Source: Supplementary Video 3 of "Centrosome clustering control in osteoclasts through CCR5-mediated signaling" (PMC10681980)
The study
The authors culture osteoclasts, the multinucleated cells that resorb bone, from bone marrow of wild-type and Ccr5-deficient mice, and compare the organisation of the cells and their vesicle traffic.

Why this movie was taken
It belongs to a set following lysosome-like vesicles around the nuclei in four conditions: wild type, Ccr5-deficient, and Ccr5-deficient expressing constitutively active Rho or Rac. By file order this is probably the wild-type cell, but no label confirms it. Single panel, unstained living mature osteoclast, external phase contrast, 100x oil objective. The red dots are not fluorescence: they are software marks on tracked dark spots, which the authors define as lysosome-like structures. Imaging is stated as 10 loops per second for 50 s; the file has 300 frames, so the exact time per frame and the span covered are unsure. No clock is printed. Scale bar 10 µm.

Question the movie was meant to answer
Do the marked vesicles move, how far and how fast, and does their movement have any preferred direction relative to the nuclei?

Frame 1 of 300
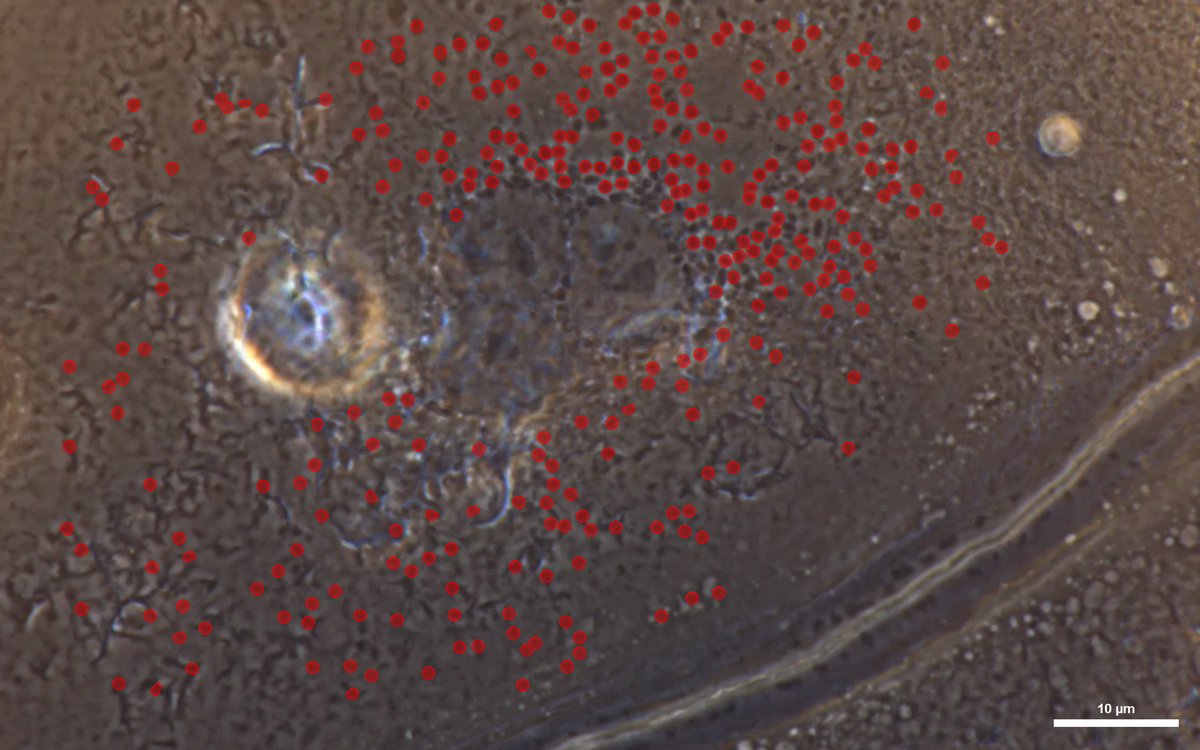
This is one thin, spread region of a mature osteoclast, a cell made by fusion of macrophage-lineage precursors. Osteoclasts are known to dissolve bone by sending acid and lysosomal enzymes such as cathepsin K to a ruffled border. Lysosome-related vesicles are carried there along microtubules by kinesin and dynein, while actin, governed by Rho and Rac, shapes the adhesion belt and the membrane. The movie asks whether these vesicles travel, and whether they favour directions toward or away from the nuclei; comparison with the other movies would test CCR5's part.

The cell is spread and organelle-rich. Probably three nuclei sit pressed together near its centre, as smooth, slightly darker rounded bodies, each about 8-10 µm across, with dark nucleolus-like patches inside. The marked lysosome-like vesicles are unevenly placed: they crowd along one side of the nuclei and thin out elsewhere. Other osteoclasts nucleate microtubules at the nuclear envelope [PMC12863296], so many vesicles may be held near such sites. The marks are incomplete, because many similar dark bodies hugging the nuclear border carry none. Dark, worm-like threads in the outer cytoplasm are probably mitochondria. The refractile sphere beside the nuclei, about 13 µm wide, could be a large vacuole or a rounded cell lying on or inside the osteoclast. The long ridge is probably the cell margin or a contact with a neighbour. A single frame cannot show motion, and phase contrast alone cannot prove that the spots are lysosomes.

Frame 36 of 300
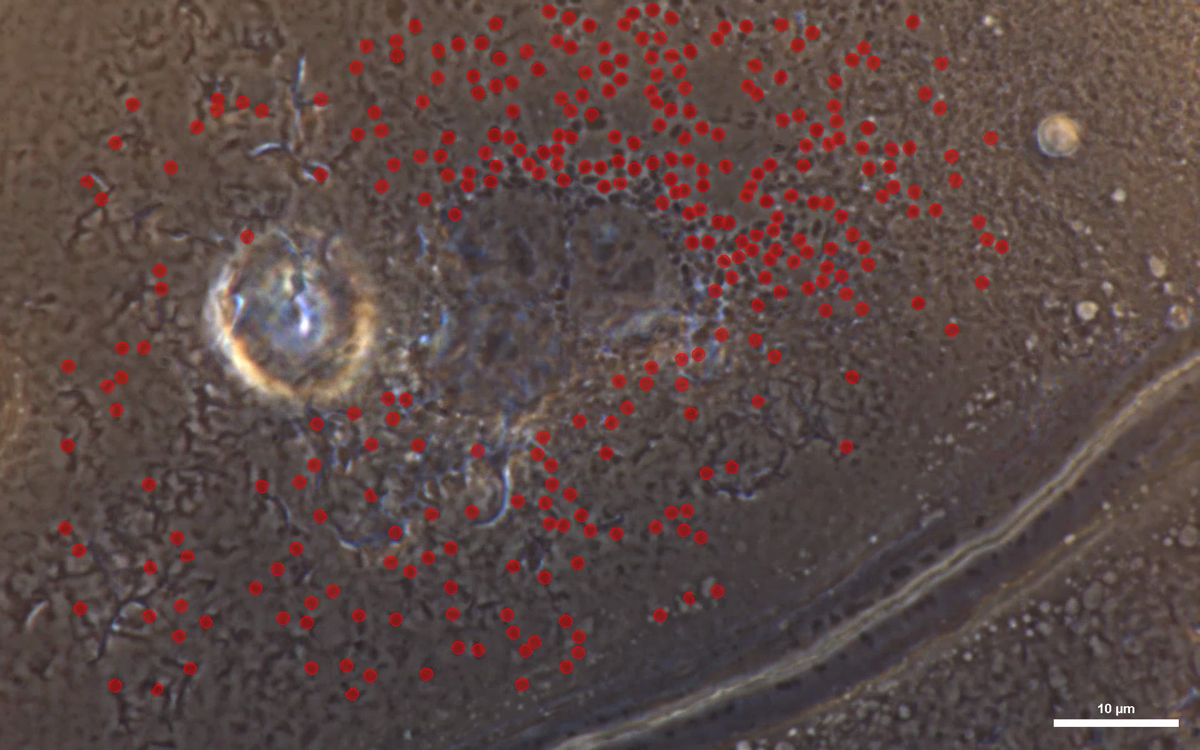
Over these first 35 frames, the marked vesicles mostly stay in place. Nearly all, including the dense group beside the nuclei, shift together by only 0.1-0.2 µm, and the nuclei, the probable mitochondria and the cell margin keep their arrangement. That small common shift is probably whole-cell or stage drift, not transport. A few marks in the sparse cytoplasm beyond the sphere move more, by roughly 0.3-0.7 µm relative to their neighbours. They could be making short motor-driven steps or jiggling within the actin meshwork; a tracking error is also possible. No shared direction toward or away from the nuclei appears. In other cells, lysosomes often pause between runs, so holding still for a few seconds need not mean transport is blocked.

The refractile sphere is the most mobile structure: it slides gradually almost 1 µm away from the nuclei, becomes slightly oval, and its inner folds rearrange. It is therefore only loosely tied to the surrounding cytoplasm, which fits either a rounded cell on top or a deformable vacuole.

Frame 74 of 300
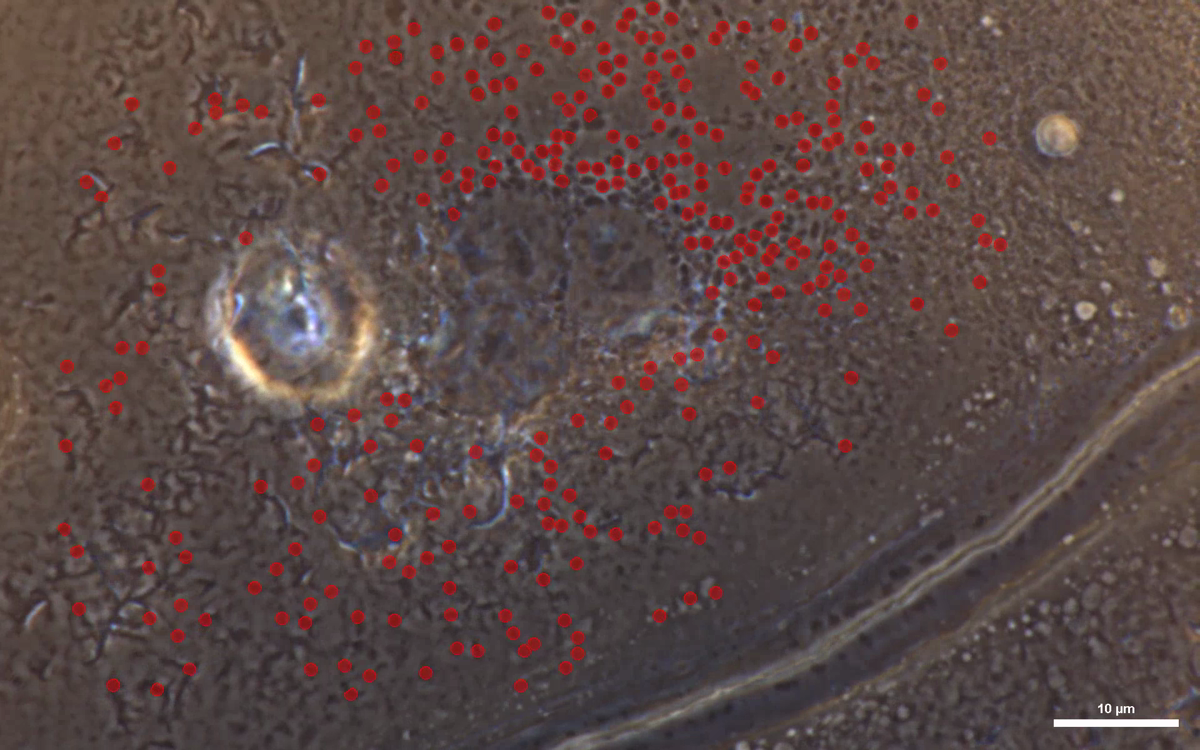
The osteoclast is still holding nearly all of its marked vesicles in place. Most shift together by only about 0.1 µm, and the dense group beside the nuclei keeps its pattern. A few marks, at the edges of the population and in the dense group, move 0.2-0.4 µm relative to their neighbours. The movers share no heading toward or away from the nuclei. Slow undirected wander in a crowded cytoplasm, or caging by actin and neighbouring organelles, explains this better than sustained motor runs, though paused runs remain possible over so few seconds.

The refractile sphere creeps slightly further away from the nuclei until about frame 55, then reverses and moves back toward them by roughly 0.3-0.5 µm. This back-and-forth is not steady migration; it fits a body rocking or rolling on a loose attachment. Its interior keeps reshaping: the short bright streak curls into a crescent, most clearly near the end. Its contents therefore remain mobile, perhaps as membranes fold inside a vacuole or a rounded cell's surface ruffles; a slight change of focus could exaggerate this.

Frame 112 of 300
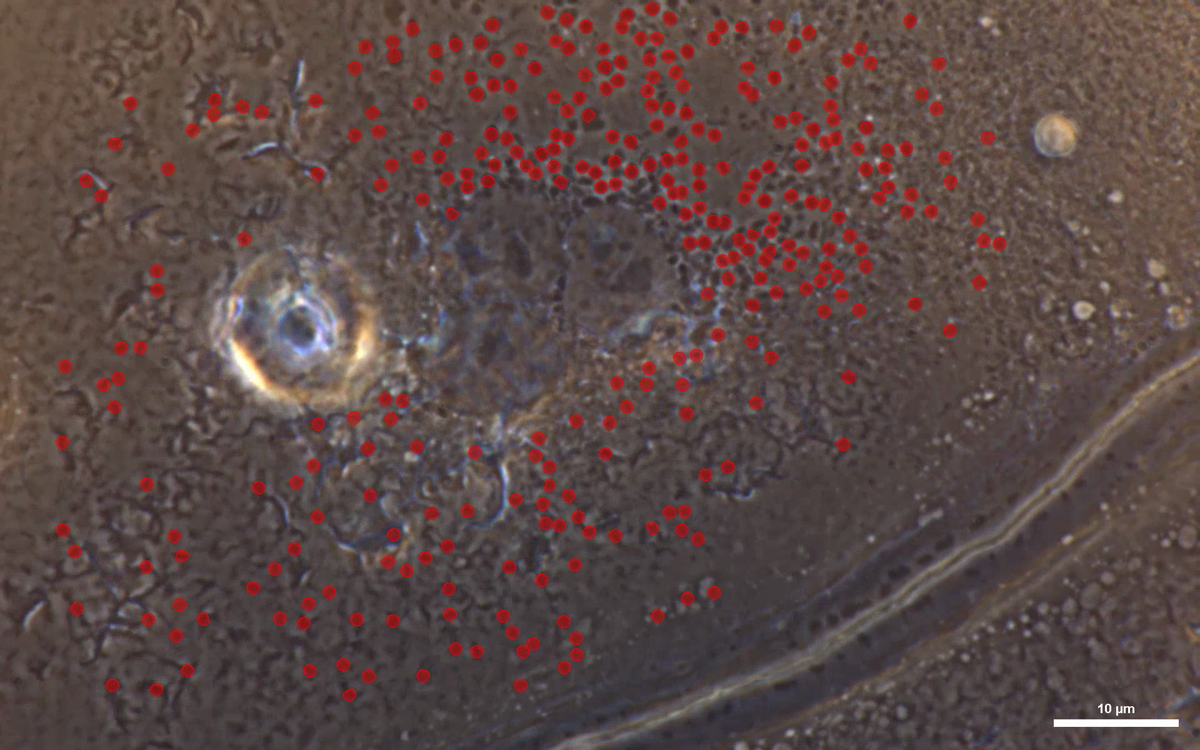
The osteoclast still shows no net vesicle traffic. Most marked vesicles shift together by about 0.1 µm, the dense group beside the nuclei keeps its pattern, and only a few marks depart from their neighbours, such as one in the sparse cytoplasm beyond the sphere that moves about 0.3 µm. Such isolated steps, with no shared heading toward or away from the nuclei, again favour slow undirected wander or caging over sustained runs.

Other structures do change. Between the sphere and the nuclei, separate bright beads and a short streak link up into a branched chain over this interval, probably membrane folds or organelles joining or coming into focus.

The refractile sphere moves on toward the nuclei by about another 0.3-0.4 µm: its rim on the far side pulls in while its nucleus-facing rim advances, and the outline becomes rounder. Its inner crescent gradually closes into a ring around a dark centre. A rounding body under surface tension or cortical tension, rolling slightly as membrane folds inside it, would look like this. Nearby cytoplasm stays equally sharp, so a whole-field focus change is unlikely, but the sphere itself could be shifting vertically.

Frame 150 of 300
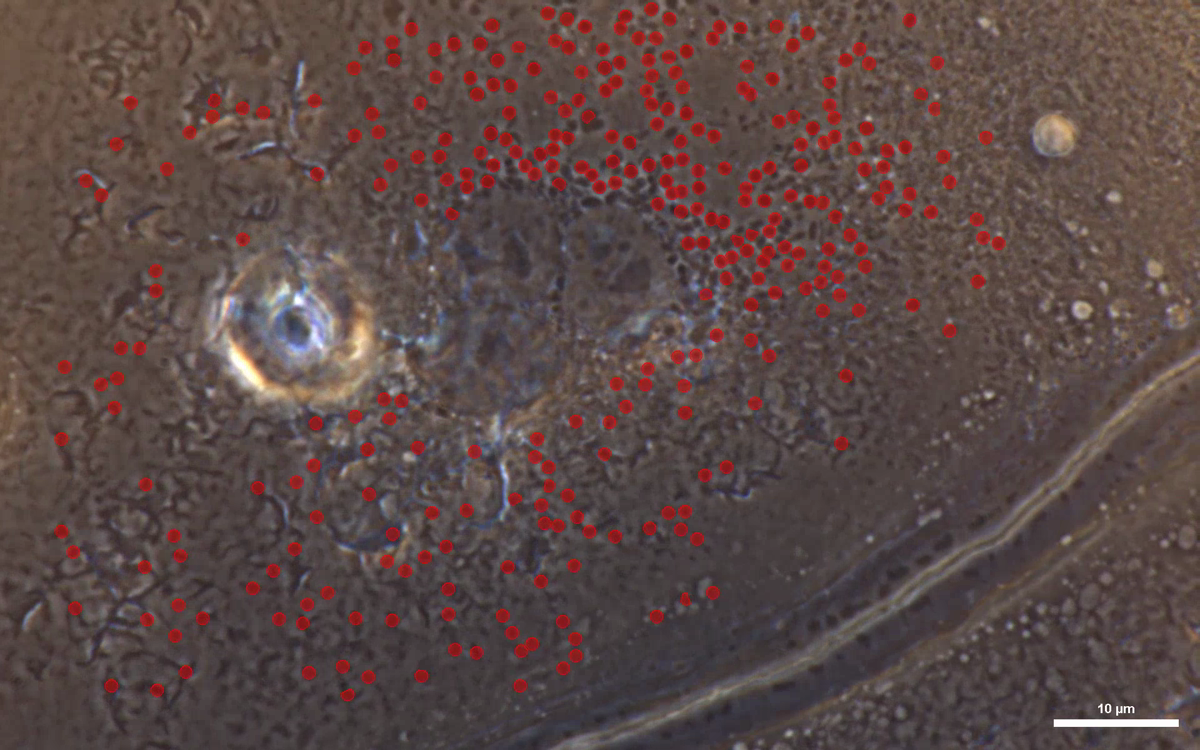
The osteoclast keeps its marked vesicles almost stationary through the halfway point. They and the surrounding organelles share a shift of roughly 0.1 µm, and the crowded group beside the nuclei keeps its spacing. A few marks, such as one in the sparse cytoplasm beyond the sphere, depart from their neighbours by only about 0.2-0.3 µm, with no common heading toward or away from the nuclei. Slow undirected wander or caging still fits best. Pauses between motor runs are not excluded, because the time covered is uncertain, and tracking may favour spots that stay put and miss fast ones.

The sphere's return toward the nuclei has ended, and it drifts back away from them by roughly 0.3-0.4 µm while its outline barely changes. Its inner ring persists around the dark centre, brightening on one side, so internal folding is slower than in the previous interval. This does not distinguish a vacuole from a rounded cell.

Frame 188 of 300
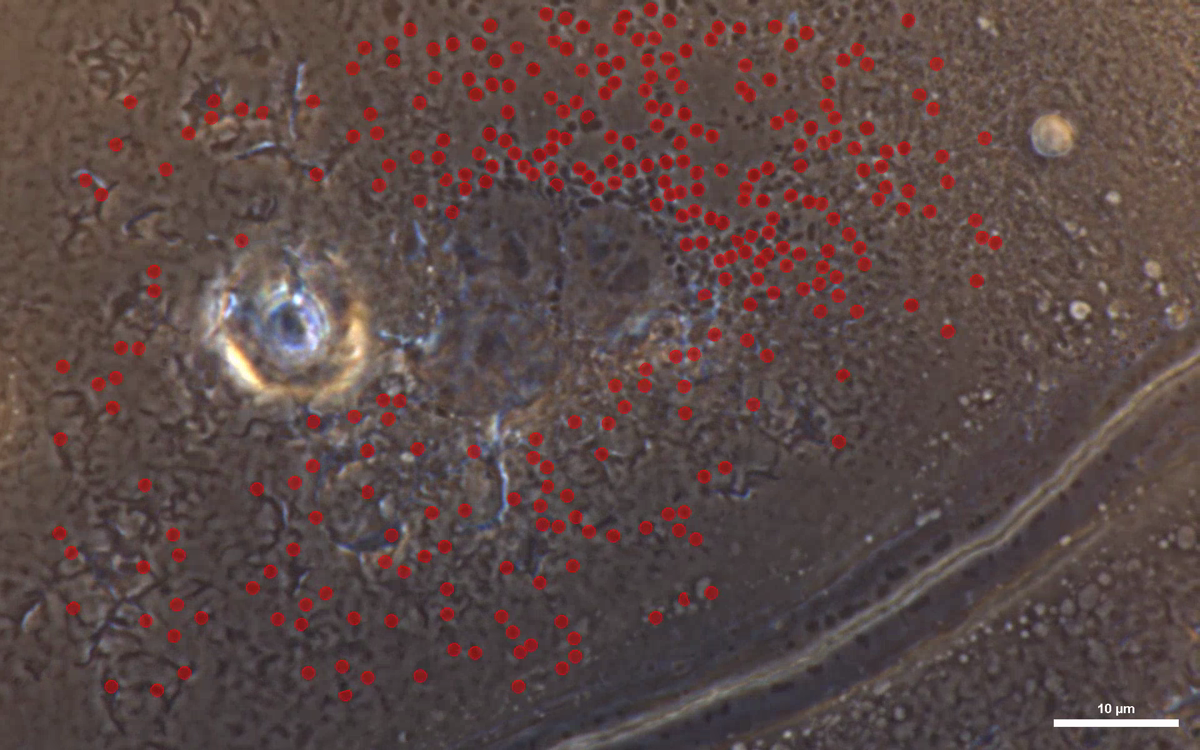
The osteoclast still holds its lysosome-like vesicles almost in place. Most marks drift together with the nuclei and threads by about 0.1-0.2 µm, and the few that deviate do so by no more than about 0.2-0.3 µm, with no common heading relative to the nuclei. The crowded perinuclear group keeps its spacing and shows no outward stream, so slow undirected wander or caging remains the better fit for the tracked vesicles. It cannot exclude paused motor transport, or fast vesicles that were never marked.

The refractile sphere continues its slow remodelling. Its nucleus-facing rim draws in by perhaps 0.3 µm and looks narrower, while the opposite rim hardly moves, and the inner ring shifts the same way, away from the nuclei. A small bright fold also stands out on the far rim by the end. Slight shrinkage or a gentle roll of a deformable body could produce this; neither a vacuole nor a rounded cell is ruled out.

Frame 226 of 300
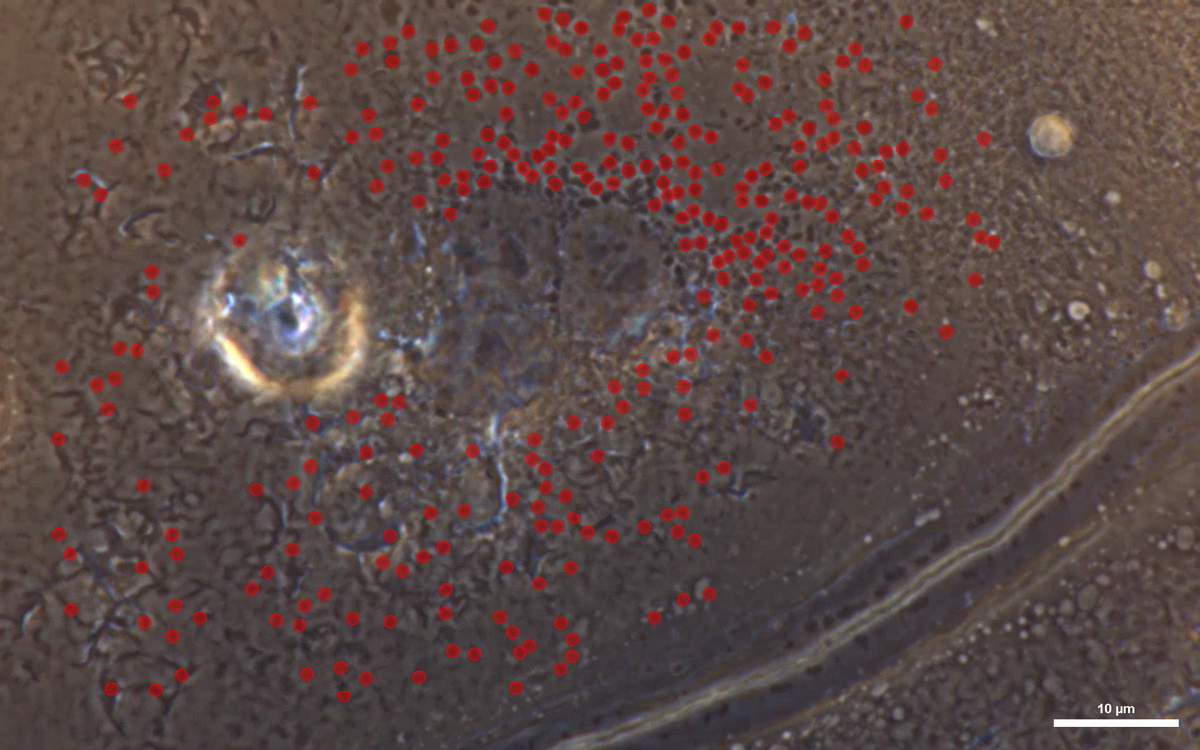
The osteoclast keeps its lysosome-like vesicles close to where they were through three quarters of the movie. Nearly all the marks share a drift of about 0.1-0.2 µm with the nuclei and the thread-like organelles. A few, in the crowded side as well as near the bright folds, depart from their neighbours by 0.3-0.5 µm, with no common heading relative to the nuclei. The perinuclear crowd neither spreads nor tightens. Such small, unaligned displacements continue to fit slow wander or caging in a crowded cytoplasm rather than directed transport.

The refractile sphere begins to move again late in the interval: its outline creeps roughly 0.3-0.4 µm, obliquely away from the nuclei, from about frame 210. Its inner ring holds at first, then, mainly in the second half of the interval, becomes smaller and less complete while staying bright on the side facing the nuclei. A mottled bright patch develops between the ring and the rim. Folding membranes could do this, as could a small roll or vertical shift of the sphere; neither identifies it as a vacuole or a rounded cell.

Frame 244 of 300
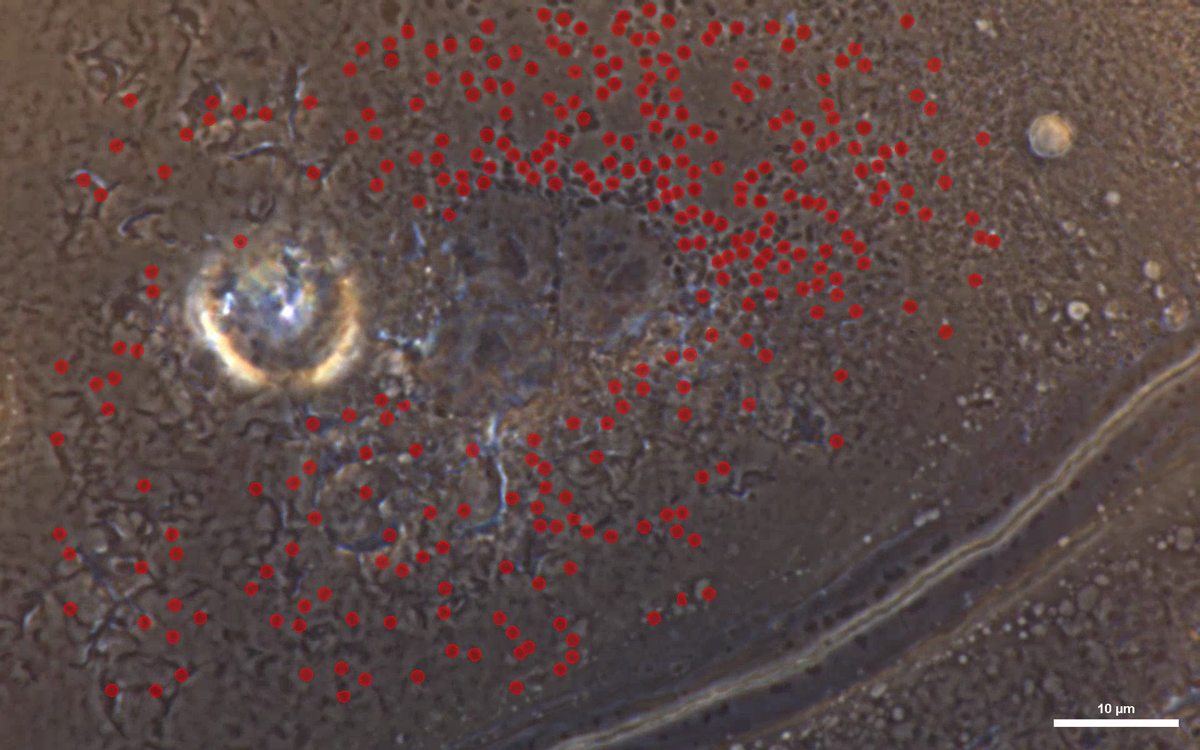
The refractile sphere accelerates while the osteoclast's lysosome-like vesicles stay put. The sphere moves little at first, then slides roughly 1 µm, obliquely away from the nuclei, mostly after about frame 235; at 10 frames per second this would be near 1 µm/s. Over the same period its inner ring closes: the dark centre shrinks and gives way to small bright folds. The surrounding cytoplasm stays in place, so stage drift is not the cause; the sphere is probably being nudged by cortical or membrane tension, or rolling, while its membranes fold. After the earlier slide away from the nuclei and the return, its motion looks episodic.

Most marked vesicles shift by no more than about 0.1 µm, and the perinuclear crowd keeps its pattern. One mark beside the sphere steps about 0.4 µm late on, unlike its neighbours. This could be a motor step, a push from cytoplasm disturbed by the sphere, or a tracking error. No shared heading relative to the nuclei appears, so nothing here points to directed transport.

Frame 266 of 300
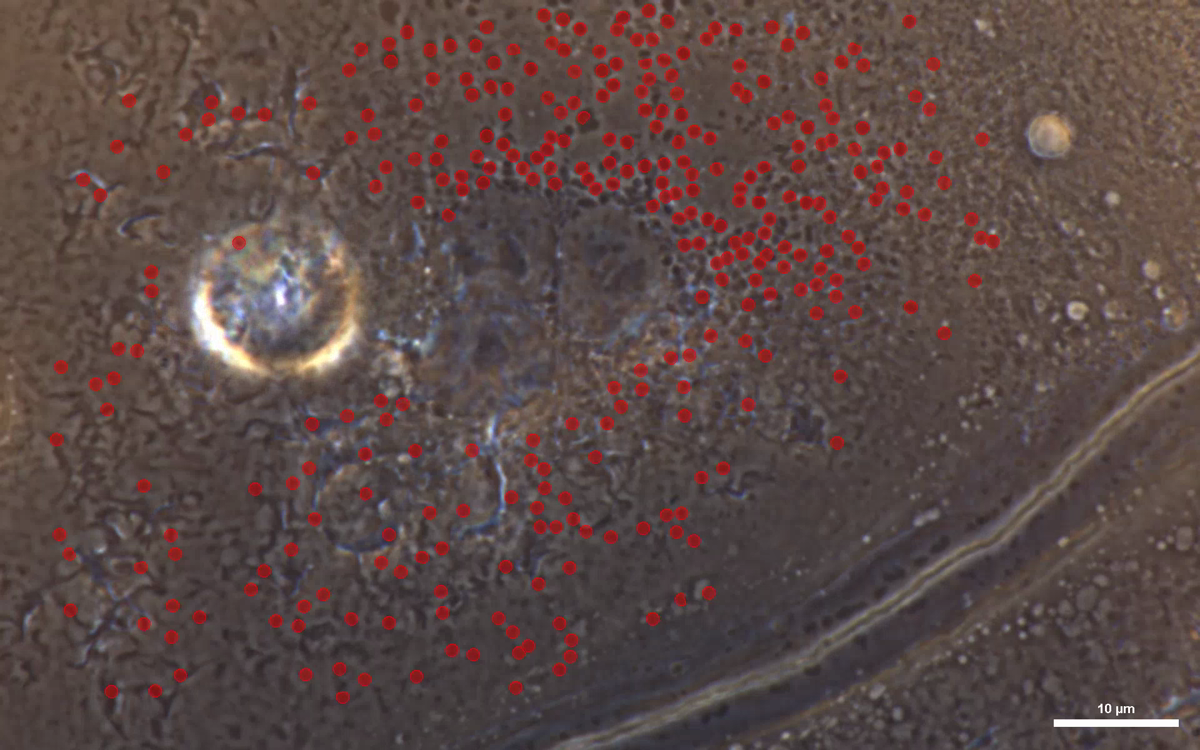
The refractile sphere slides again, by roughly 0.8 µm and mostly in the first half of the interval, then slows, while the osteoclast's marked vesicles hold position. It moves largely alongside the nuclei rather than away from them. Its rim becomes more complete and brightens on the side away from the nuclei, and one of the two bright inner folds fades, so its membranes are still remodelling or the body is rolling.

The rim passes across the nearest vesicle mark, which shifts by less than about 0.1 µm. If that mark follows a real vesicle, the two lie at different depths and are weakly coupled. This modestly favours a rounded cell on the osteoclast over a vacuole embedded beside the vesicle, and weakens the idea that the sphere pushed a different vesicle in the previous interval.

Elsewhere, the marks share a drift of about 0.1 µm, the few that deviate do so by no more than 0.2-0.3 µm, the perinuclear crowd keeps its spacing, and no heading relative to the nuclei appears, so slow undirected wander or caging still fits.

